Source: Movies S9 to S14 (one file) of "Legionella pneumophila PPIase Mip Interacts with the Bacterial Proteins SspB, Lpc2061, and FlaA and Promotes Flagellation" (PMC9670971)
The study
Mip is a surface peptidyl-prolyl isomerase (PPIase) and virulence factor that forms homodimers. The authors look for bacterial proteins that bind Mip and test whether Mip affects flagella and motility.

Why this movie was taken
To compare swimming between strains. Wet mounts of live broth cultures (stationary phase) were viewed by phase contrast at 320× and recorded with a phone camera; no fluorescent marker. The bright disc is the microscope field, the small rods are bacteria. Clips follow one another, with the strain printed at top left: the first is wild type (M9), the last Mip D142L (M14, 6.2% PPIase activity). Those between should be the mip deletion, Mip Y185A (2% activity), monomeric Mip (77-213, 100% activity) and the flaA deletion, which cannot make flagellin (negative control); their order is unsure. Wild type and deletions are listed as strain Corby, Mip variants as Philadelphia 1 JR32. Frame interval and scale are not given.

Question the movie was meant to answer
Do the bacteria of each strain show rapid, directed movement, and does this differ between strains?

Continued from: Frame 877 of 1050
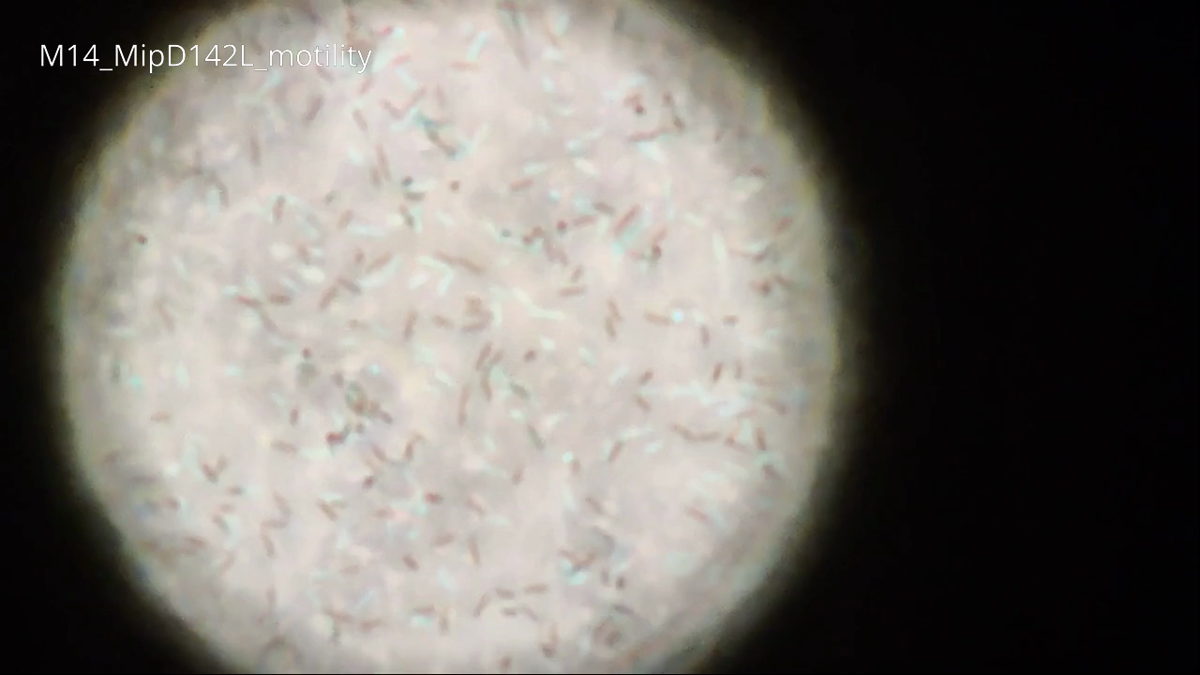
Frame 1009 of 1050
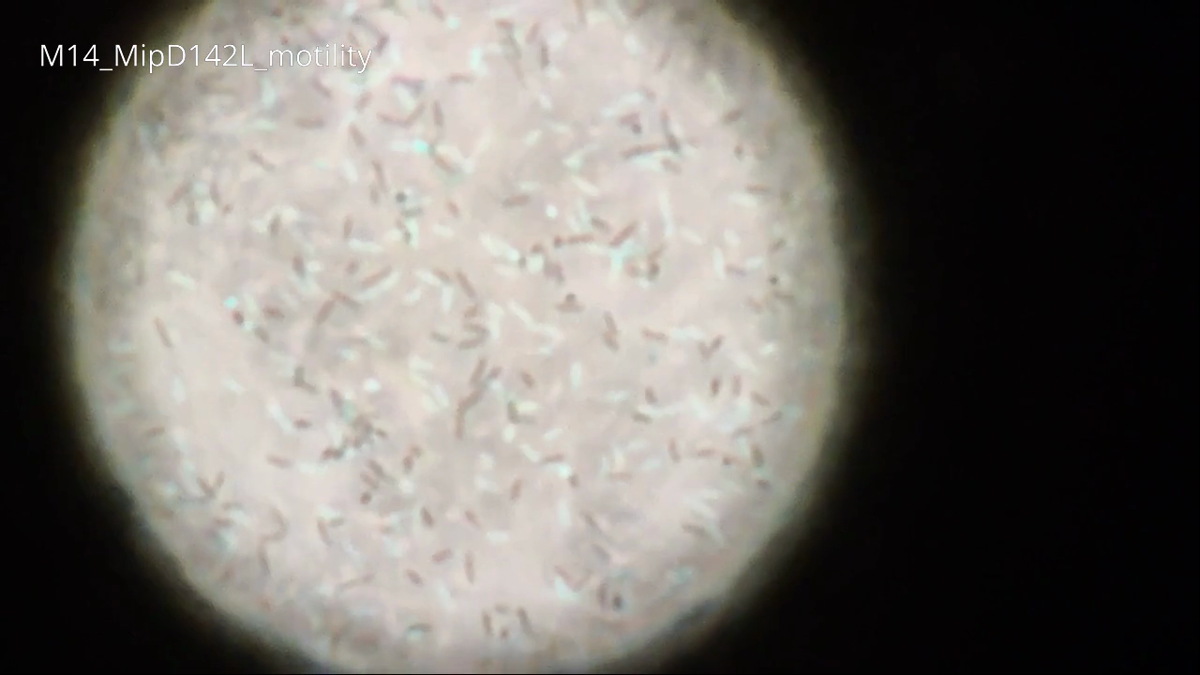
The Mip D142L culture holds both fixed and loose cells. The cluster in the lower left, the V-shaped pair beside it and the upper-left rod keep their arrangement, but only about half of the sharp cells are still in place after 20 frames, against about nine in ten in the flaA deletion. Roughly a third of the cells that can be followed shift by more than a third of a rod length in that time, which almost none did in the flaA deletion, the mip deletion or the monomer.

The loose cells turn and wander more than they run. One slips out between two rods and moves away about one and a half rod lengths while swinging round; an L-shaped pair near the rim pivots and creeps along. A cell just left of the cluster stays end-on as a dot for many frames and then lies down as a rod in nearly the same place, probably held by one end. Brownian motion could cause all of this, and no steady run stands out from chance, though swimmers well below a tenth of the cells could be missed.

The two active-site variants therefore do not look alike: D142L cells are partly free, Y185A cells are held. JR32 cells can evidently stay loose in a wet mount, but whether these swim remains open.

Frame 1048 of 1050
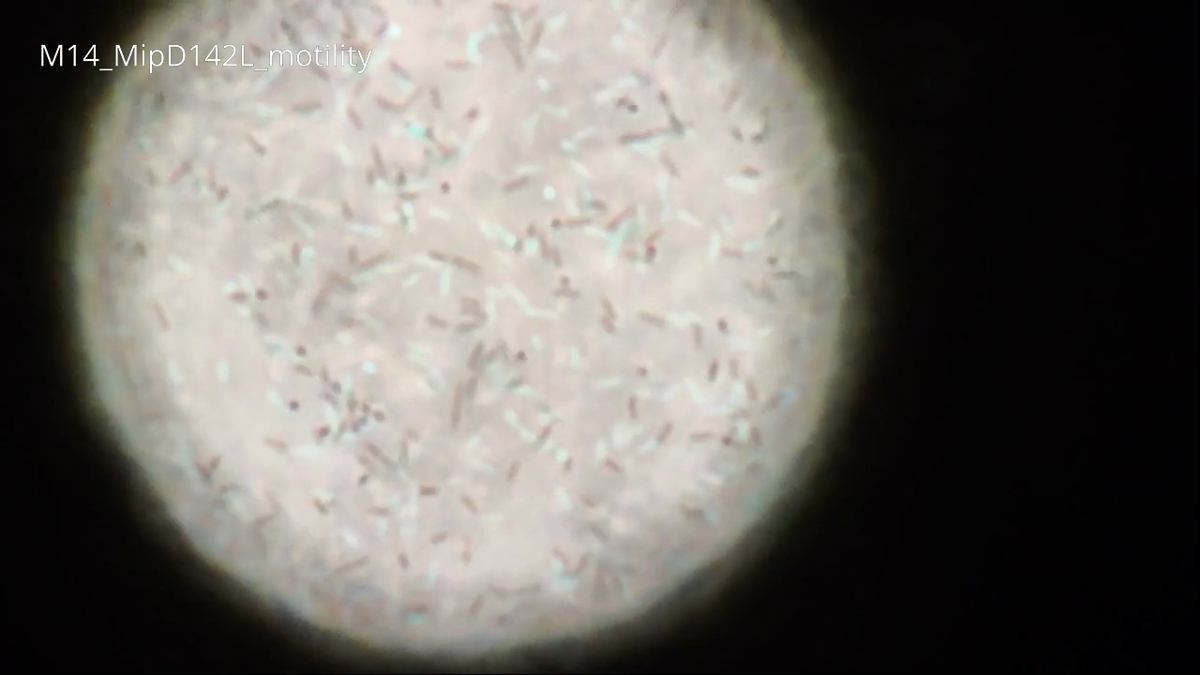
The Mip D142L cells stay partly loose to the end, still without a clear directed run. About six in ten sharp cells keep their place over 20 frames, and roughly a quarter of those followed shift by more than a third of a rod length, while the overall shift largely follows the disc. The cell beside the lower-left cluster goes on switching between dot and short rod as its neighbours keep still, so it really tips rather than drifting out of focus. It stays in each state for irregular lengths of time, not the steady spin a tethered, turning motor would give, so Brownian tipping of a cell held at one end explains it well.

Across the strains, the wild type is wholly loose, D142L partly so, and the flaA deletion, mip deletion, active monomer and Y185A are almost wholly fixed. That ordering would fit motility that tolerates 6% activity but not 2%, nor loss of the dimer. But it ranks how freely cells move, not swimming, because neither loose strain shows directed runs here. Adhesion to glass, culture state or the preparation could produce the same ranking, and stillness cannot distinguish missing flagella from stalled motors.

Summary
In *Legionella pneumophila*, an ion-driven motor at the cell pole turns a FlaA filament and pushes the rod. Mip could affect swimming if it helps flagellar proteins fold or assemble, but this movie shows cells, not flagella.

Frame times are unknown, so I use frame numbers. Wild-type cells (1–178) formed a dense suspension that drifted slowly together while every followed rod jostled and tipped independently; within 20 frames almost none kept its neighbours (7% in place, 5% by chance). The flaA deletion (179–351) was the opposite, with about 92% in place. The mip deletion (352–523), active monomeric Mip (525–701) and low-activity Y185A (703–875) were also fixed, at about 94%, 79% and 78% in their steadiest stretches. Population-wide shifts there came from the slide, phone or focus.

Mip D142L (from 877) lay between: about half its cells stayed in place, while others wandered, pivoted or tipped. Like the wild type, it consisted of short rods and end-on dots.

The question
Partly answered. The strains clearly differ in how freely their cells move: wild type fully, D142L partly, and the flaA deletion, mip deletion, monomer and Y185A hardly at all. Rapid, directed movement is not shown for any strain. Followed wild-type and D142L cells step in random directions, and straight runs are no commoner than chance. Steady swimmers making up about a tenth of the cells should have been found at half a rod length or more every two frames, but a smaller minority could be missed.

A later review of this work reports that Mip promotes flagellation and that the Y185A and monomer strains carry fewer flagella (PMC10017501), which agrees with their stillness here. The movie alone cannot prove the link: a missing filament should not stop Brownian jiggling, so the still cells are probably also held to the glass, and there is no JR32 wild-type control.

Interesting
1. Looseness and cell form go together. The two clips with loose cells (wild type, D142L) lack obvious filaments and share similar lighting; the four still clips contain long filaments (310, 352, 526, 835). The cultures or preparation sessions may differ, for example in growth stage, which would also alter flagellation, or Mip may affect division. The pattern is clear, the cause unsure. Matched growth curves, cell-length counts and FlaA blots would test it.

2. D142L and Y185A differ although both lose most catalysis (about 6% and 2%). Flagellar function may have a low threshold for activity, or Y185A may bind a partner less well; the review reports weaker binding of Lpc2061 by Y185A. Binding assays and flagellar counts for both variants, with a JR32 wild type, would separate these. Confidence is low while the clips differ in other ways.

3. One D142L cell tips repeatedly between dot and rod in one place (897–1049) while its neighbours keep still. Its irregular timing favours Brownian tipping of a cell held at one end over a turning motor. High-speed tracking, with and without an ionophore that stops the motor, would test this and would also show whether the wild-type jostling is active.

